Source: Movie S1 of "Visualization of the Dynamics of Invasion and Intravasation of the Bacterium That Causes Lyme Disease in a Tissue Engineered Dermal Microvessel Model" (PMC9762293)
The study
The authors line a channel about 150 µm wide in a type I collagen gel with human dermal microvascular endothelial cells, perfuse it with medium, inject Borrelia burgdorferi into the gel about 900 µm from the vessel to mimic a tick bite, and film the bacteria in the gel and at the vessel.

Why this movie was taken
It is a representative recording of the kind used to track individual bacteria and measure their paths, speeds and turning angles. Single panel, 20× confocal, focused on a plane through the vessel, so the vessel wall appears as two horizontal lines with the lumen between them and collagen gel above and below. Green: GFP-labelled B. burgdorferi (B31-A3 strain). Magenta: endothelial cells (CellTracker Deep Red). Bacteria can move in and out of the focal plane. Such recordings were made 24 or 48 h after inoculation (which one is not stated here), acquired at 1 s per frame; the file has 223 frames with a printed clock from 00:00 to 15:00 (mm:ss). Scale bar 100 µm.

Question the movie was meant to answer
How, if at all, do individual bacteria move in the collagen gel and near the vessel over 15 min?

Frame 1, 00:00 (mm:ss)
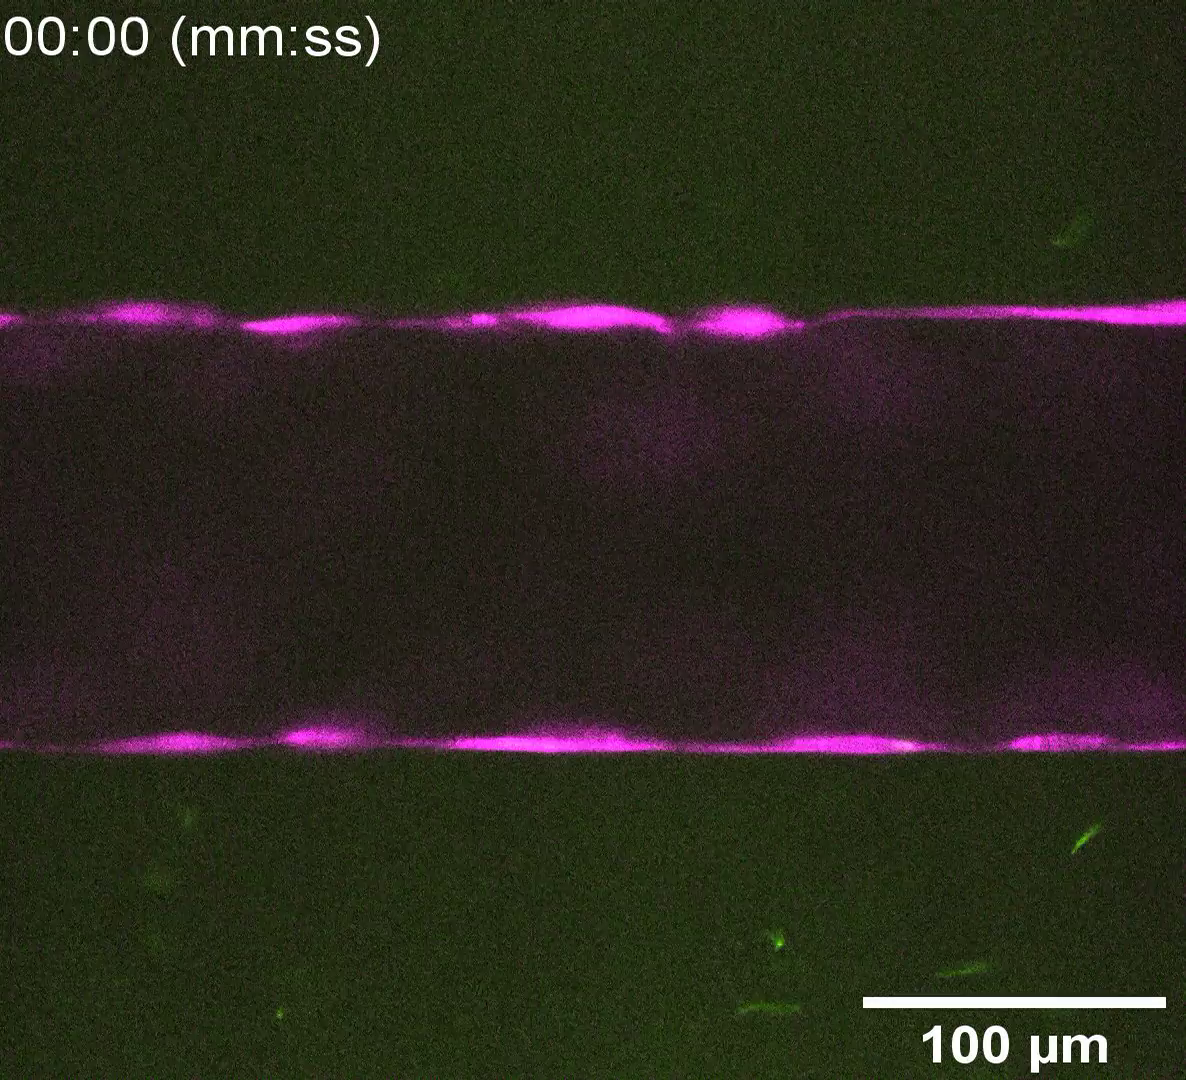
This is a model of dermis after a tick bite: a perfused vessel of human microvascular endothelial cells inside type I collagen, with *Borrelia burgdorferi* in the matrix. Each spirochete is known to swim by rotating flagella enclosed between its inner and outer membranes. The motors sit near both cell poles, and their rotation sends waves along the flexible body. Opposite rotation at the two ends drives a run, while the same sense makes the cell flex without progress. In collagen, fibres can give the body something to push against, or trap it. The movie tests which bacteria run, reverse or stay lodged, and whether any reach or cross the endothelium.

At the start, the endothelium forms two thin, nearly continuous walls about 140 µm apart, thicker where cell bodies, probably around nuclei, bulge. Dim stretches between them are more likely thin cell margins than gaps, though one plane cannot prove it. One GFP spot already overlaps the wall at the tapered edge of an endothelial cell, so at least one bacterium has probably reached the vessel. The others lie scattered singly in the gel, mostly on one side, the nearest about 23–25 µm from a wall; none is evident in the lumen. Several are seen lengthwise at differing orientations; compact spots are probably tilted, end-on or bent cells. A single frame cannot show which are motile.

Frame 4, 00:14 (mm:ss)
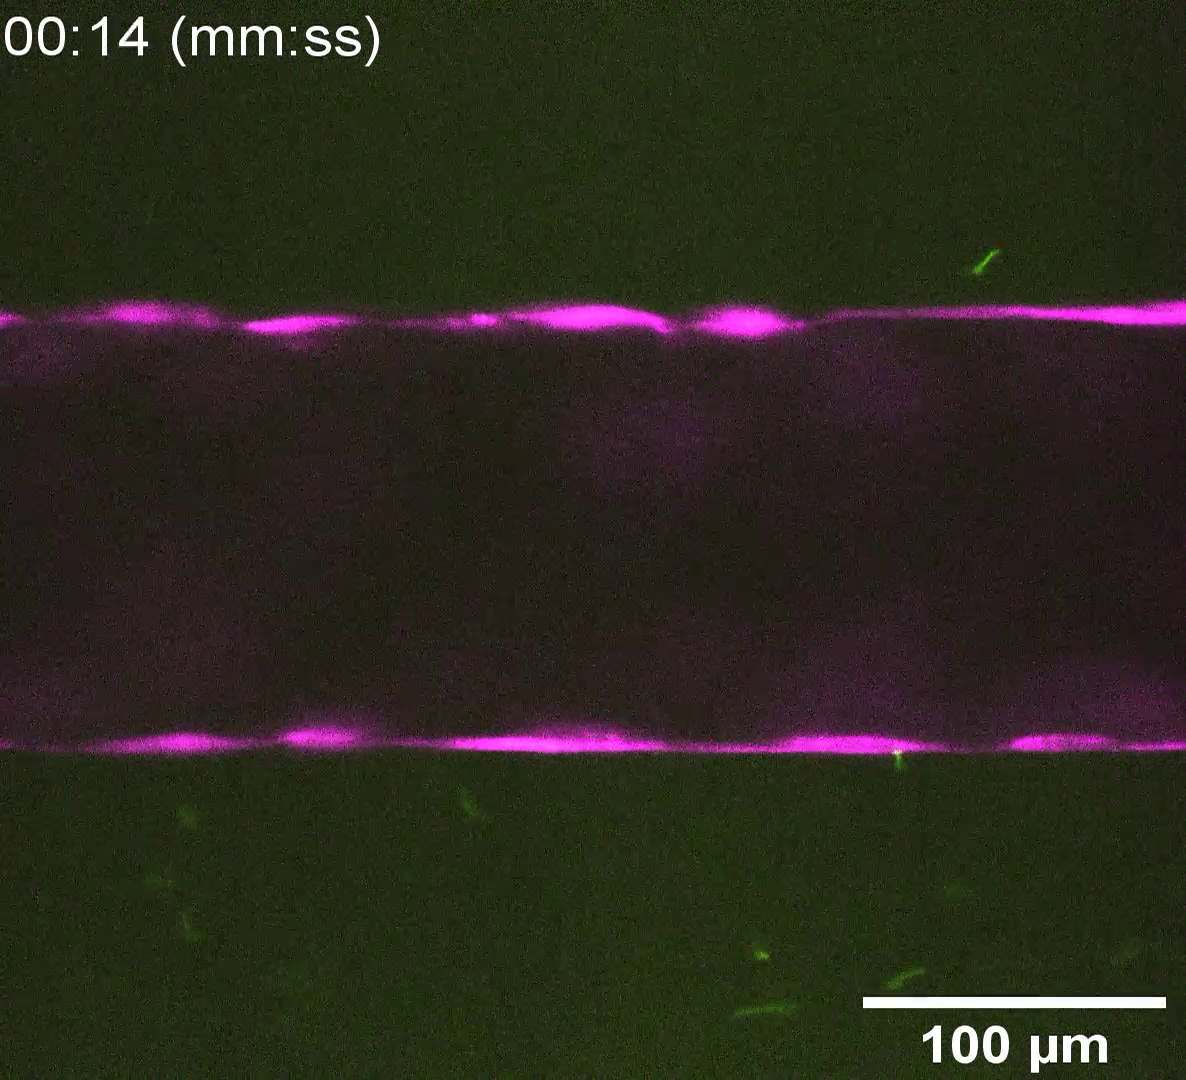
*Borrelia* in this collagen behave as a mixed population, with some running while neighbours only flex or stay lodged. On the sparser side of the vessel, one spirochete covers about 30 µm in 14 s, roughly 2 µm/s. It travels mainly along the vessel while drifting toward it, ending about 13 µm from the endothelium, and its body tilts repeatedly, perhaps as it threads between fibres. Across the vessel, another advances about 20 µm in the first 10 s, then pauses. A neighbour bends and turns within a few micrometres, as expected if its flagella turn without net thrust or fibres trap it, while one beside it hardly moves. Others enter or leave the focal plane, so disappearance is not stopping.

The GFP spot at the endothelial cell's edge persists, and by 00:14 a short segment projects from it into the gel. This is probably one bacterium contacting the endothelium and swinging its free end into view; the overlap does not show crossing. The endothelium itself is unchanged.

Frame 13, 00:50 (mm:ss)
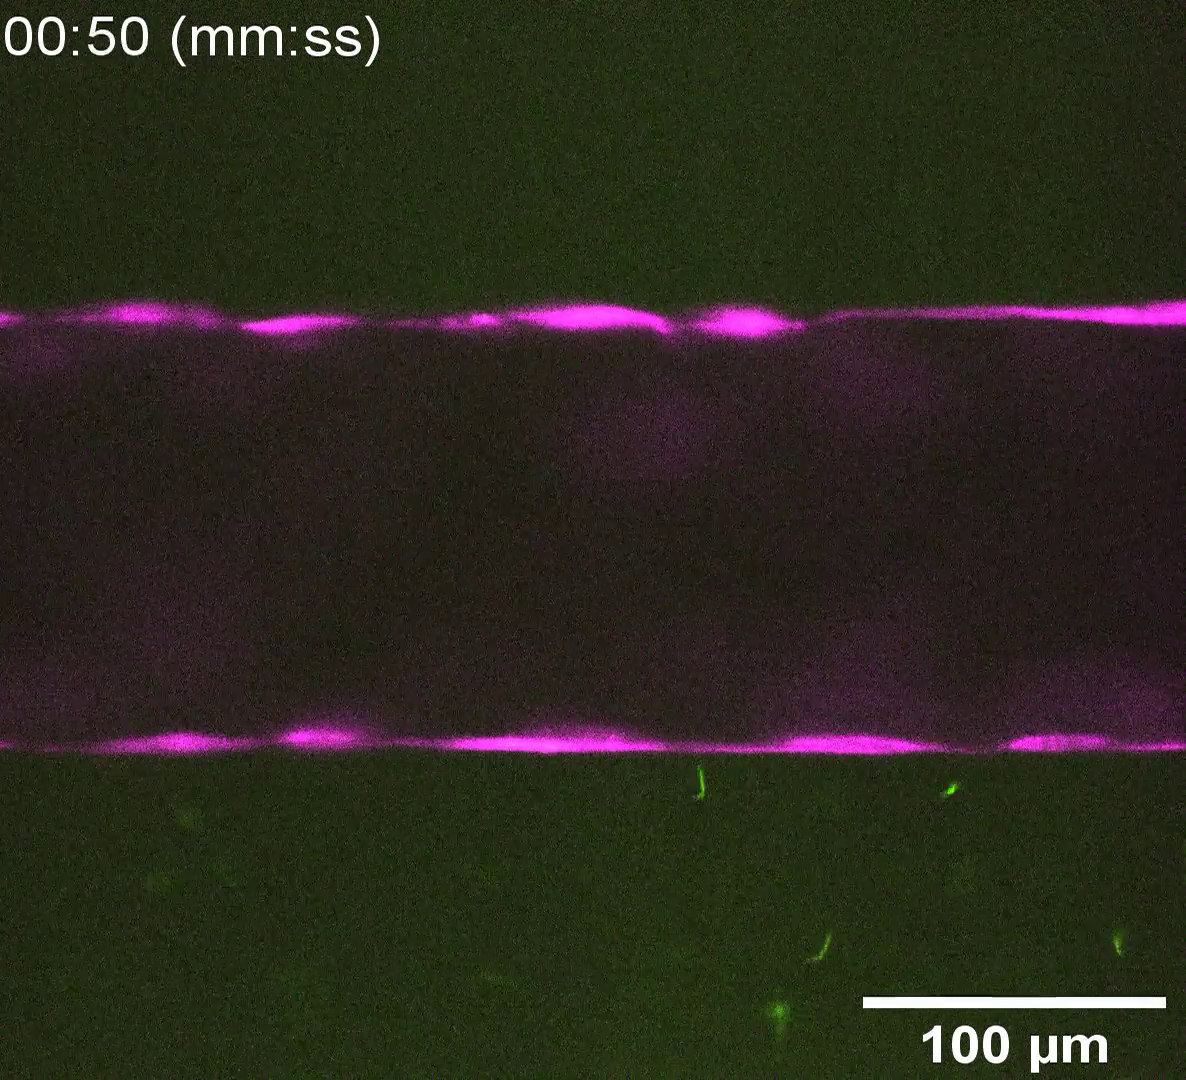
Contact with the endothelium is transient here, but the wall does not simply repel the bacterium. The wall-associated *Borrelia* still projects into the gel at 00:15, lies along the endothelial cell's tapered edge by 00:20–00:25, roughly 10 µm farther on, and is gone from view by 00:31. It either detached or slid out of the plane. No GFP appears in the lumen, so crossing is not shown.

Meanwhile another spirochete shows how abruptly holding can give way to swimming. It stays about 41 µm from the wall from 00:25 to 00:31, then covers about 70 µm by 00:45, first along the vessel and then toward it. That is near 5 µm/s, slightly above the maximum of 4.0 µm/s reported in mouse skin (PMC2408724), so collagen is hardly slowing this run. By 00:50 it is nearly perpendicular to the endothelium, its near tip about 6 µm away, and has stopped advancing. This could be steering by the fibres; one path is no evidence of attraction. Across the vessel, the earlier approaching cell lingers about 19–20 µm out until 00:25, then fades as it is glimpsed some 35 µm out, so its approach was not sustained. Deeper in the gel, one probably lodged bacterium stays in place while its outline changes, flexing or tilting without net progress.

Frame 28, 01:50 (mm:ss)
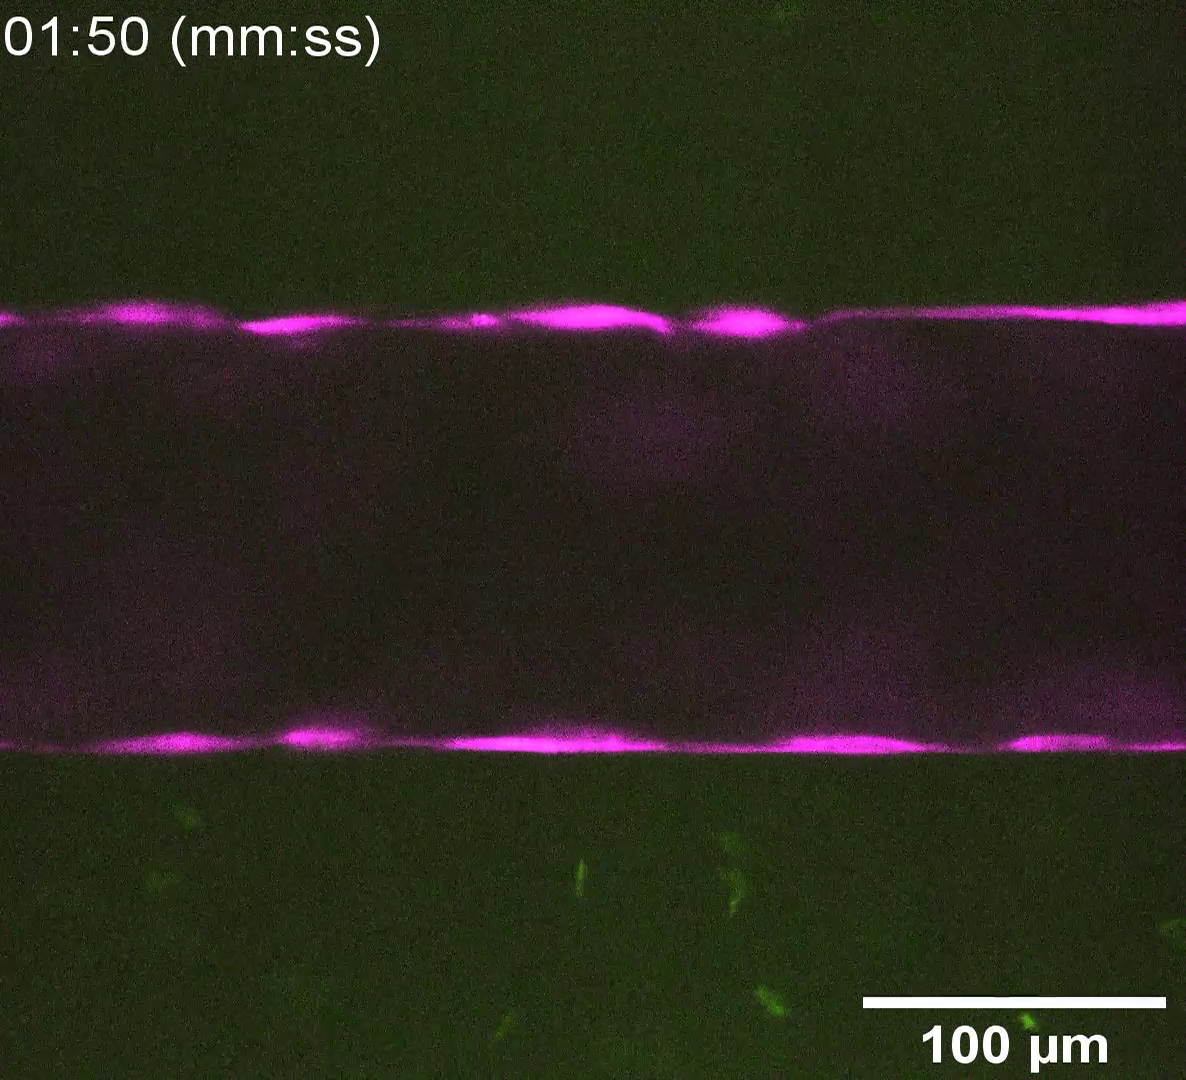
The *Borrelia* nearest the vessel keeps moving without crossing, and then swims away, so getting close to the endothelium is not enough for entry. That spirochete slides about 20 µm along the wall from 00:50 to 01:00, staying in the gel, and tilts about 12 µm out until 01:10. It then runs back into the gel, from 12 to 35 µm off the wall by 01:20 at about 2.6 µm/s, and stops there, compact and dimming, through 01:50. The same cell thus switched from approach to retreat to holding.

At another endothelial cell, one bacterium comes in at 01:21, stands perpendicular with its tip at the wall by 01:25, and appears compact on the endothelium at 01:31. At 01:35 GFP still touches that cell's edge while a second body points at the wall nearby. Only faint, blurred GFP remains on the wall afterwards, as expected if a bacterium slid slightly out of the plane.

Deeper in the gel, one bacterium, tracked by likely identity, barely advances from 01:21 to 01:31, then swims toward the vessel at about 2 µm/s, ending some 40 µm away. A lodged neighbour only tilts or flexes throughout. With cells both approaching and leaving, there is no clear attraction. The endothelium is unchanged, and no GFP is visible in the lumen.

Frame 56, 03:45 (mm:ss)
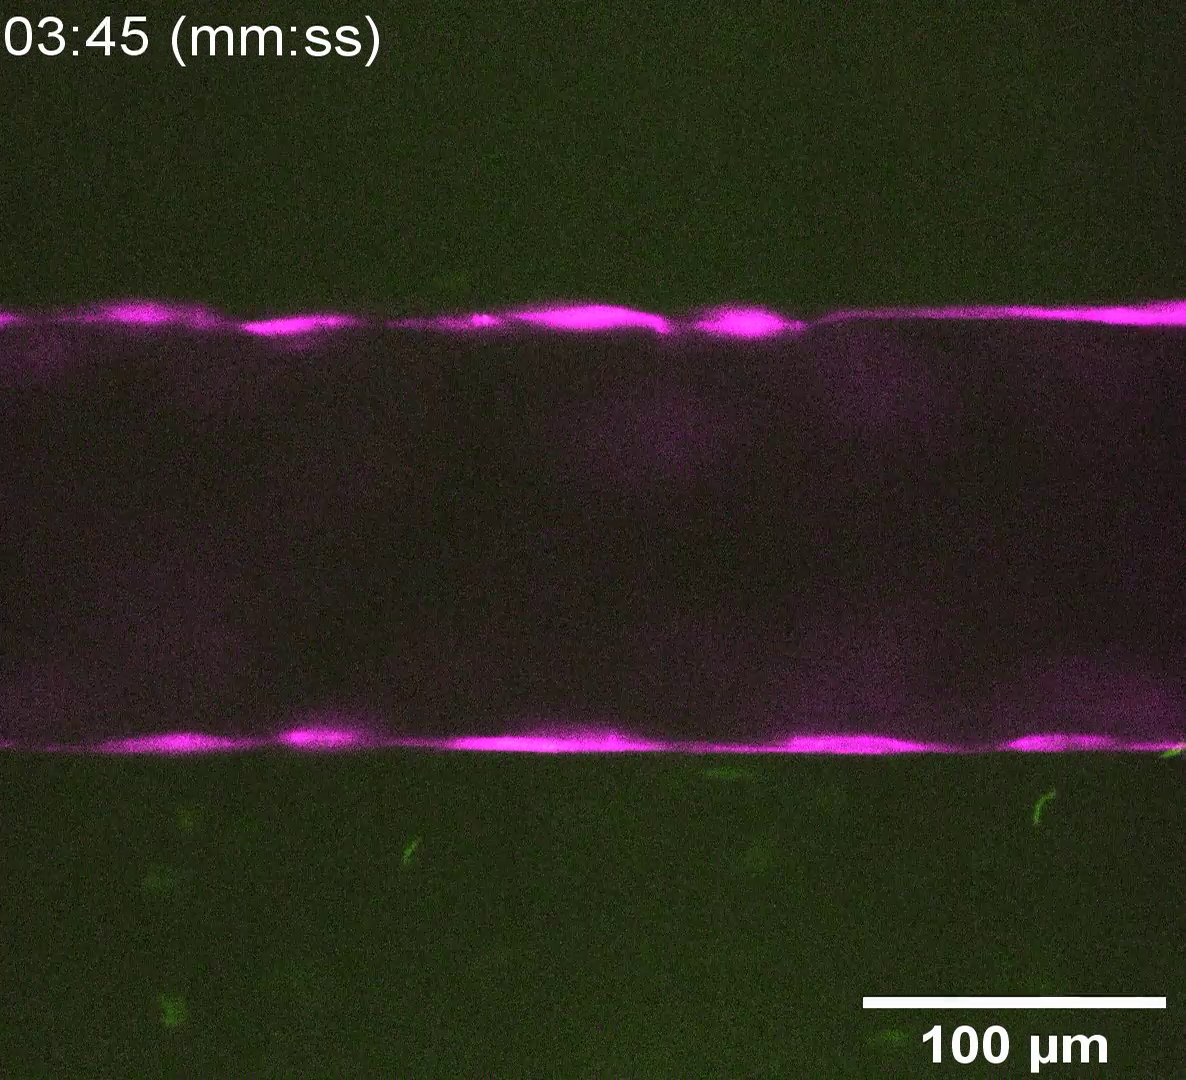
*Borrelia* repeatedly contact the endothelium at several places while a lodged minority stays in the gel. On one stretch of wall, faint GFP shifts about 20 µm along the endothelium between 01:55 and 02:20. At 02:25 a body juts from it into the gel, and by 02:31 it lies just outside, so a bacterium was probably moving along the wall slightly out of the plane before coming back into view. A bacterium touches the edge of the neighbouring cell body at 02:40–02:45, stays within about 8 µm until 03:10, and GFP overlaps that endothelial cell at 03:14–03:21 before vanishing by 03:25. If these are one or two cells, they remained at the wall for most of a minute or more.

Elsewhere contacts are shorter. One spirochete touches an endothelial cell's tapered edge at 02:10. A faint body projects from another cell's edge at 03:05–03:21, then a bacterium lies parallel to the wall about 8 µm away by 03:45. A new one overlaps the wall farther along from 03:34. No GFP is visible in the lumen, so crossing is not shown.

Two dim bacteria hold position 25–45 µm from the wall throughout. A third, in place about 32 µm out since 01:20, leaves its site after 03:14, so a hold of about two minutes can end.

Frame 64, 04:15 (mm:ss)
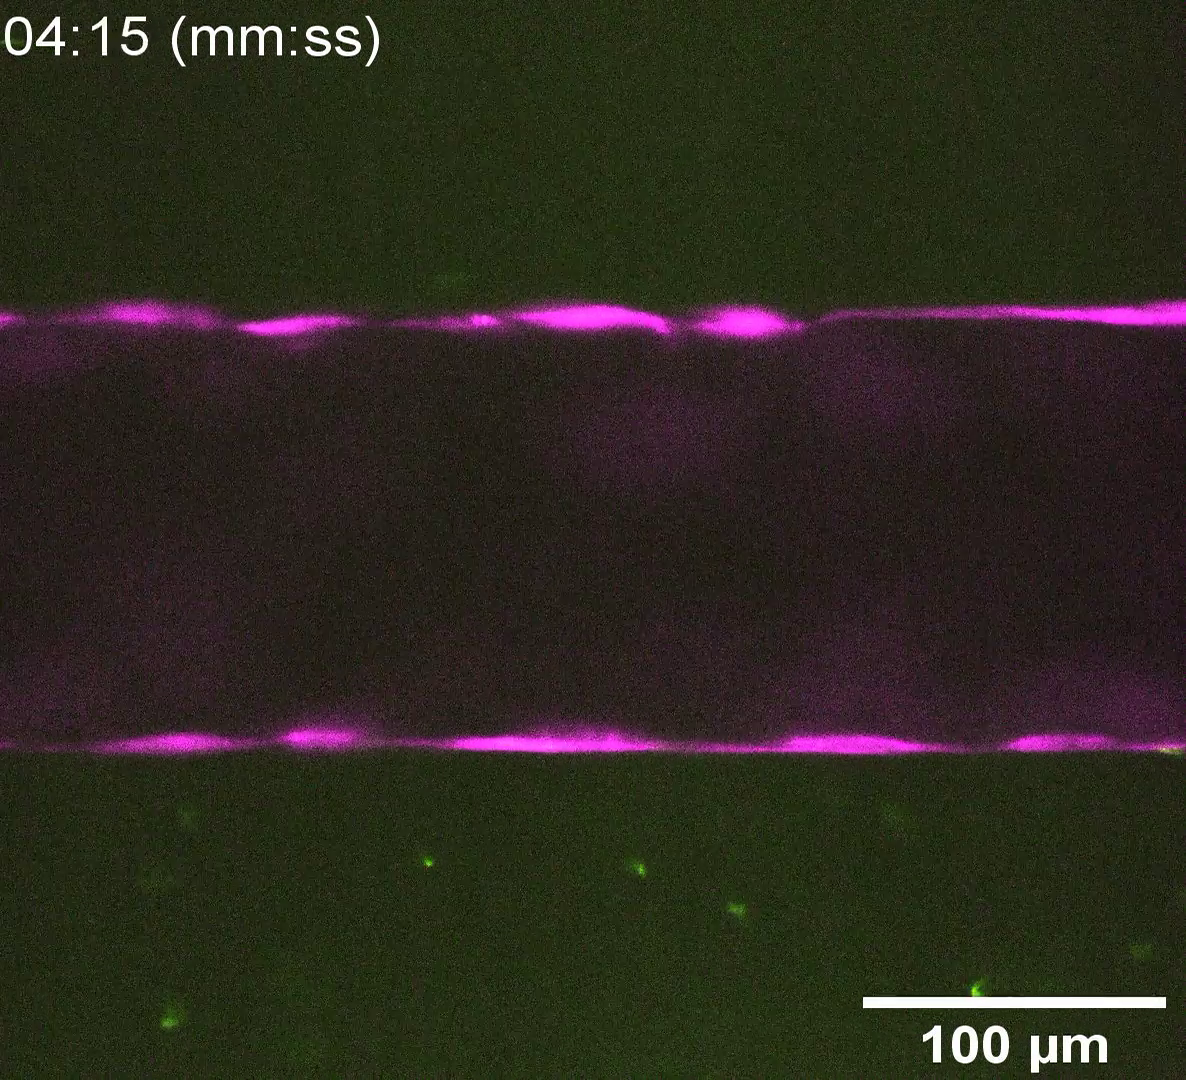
*Borrelia* reach the endothelium under their own power, yet touching it again does not lead to visible entry. A curved spirochete about 20 µm from the wall swims roughly 11 µm in 5 s (near 2 µm/s), bringing one tip within about 3 µm of an endothelial cell by 03:50. By 03:55 it has pivoted nearly perpendicular with little advance, as expected if the wall or nearby matrix blocks it while its flagella keep turning; by 04:00 it has left view. With no GFP in the lumen, moving along the wall out of the plane is likelier than crossing.

Farther along, the wall-associated bacterium extends into the gel at 03:55, then GFP lies against the wall again from 04:00 to 04:15. If it is one cell, contact can recur or last about 30 s, suggesting weak tethering.

Another spirochete runs away from the vessel near 3 µm/s, slows, then stalls about 50 µm out from 04:00, still changing outline. Stalling therefore need not mean immotility: it probably flexes or is caught by fibres. The long-lodged cells remain.

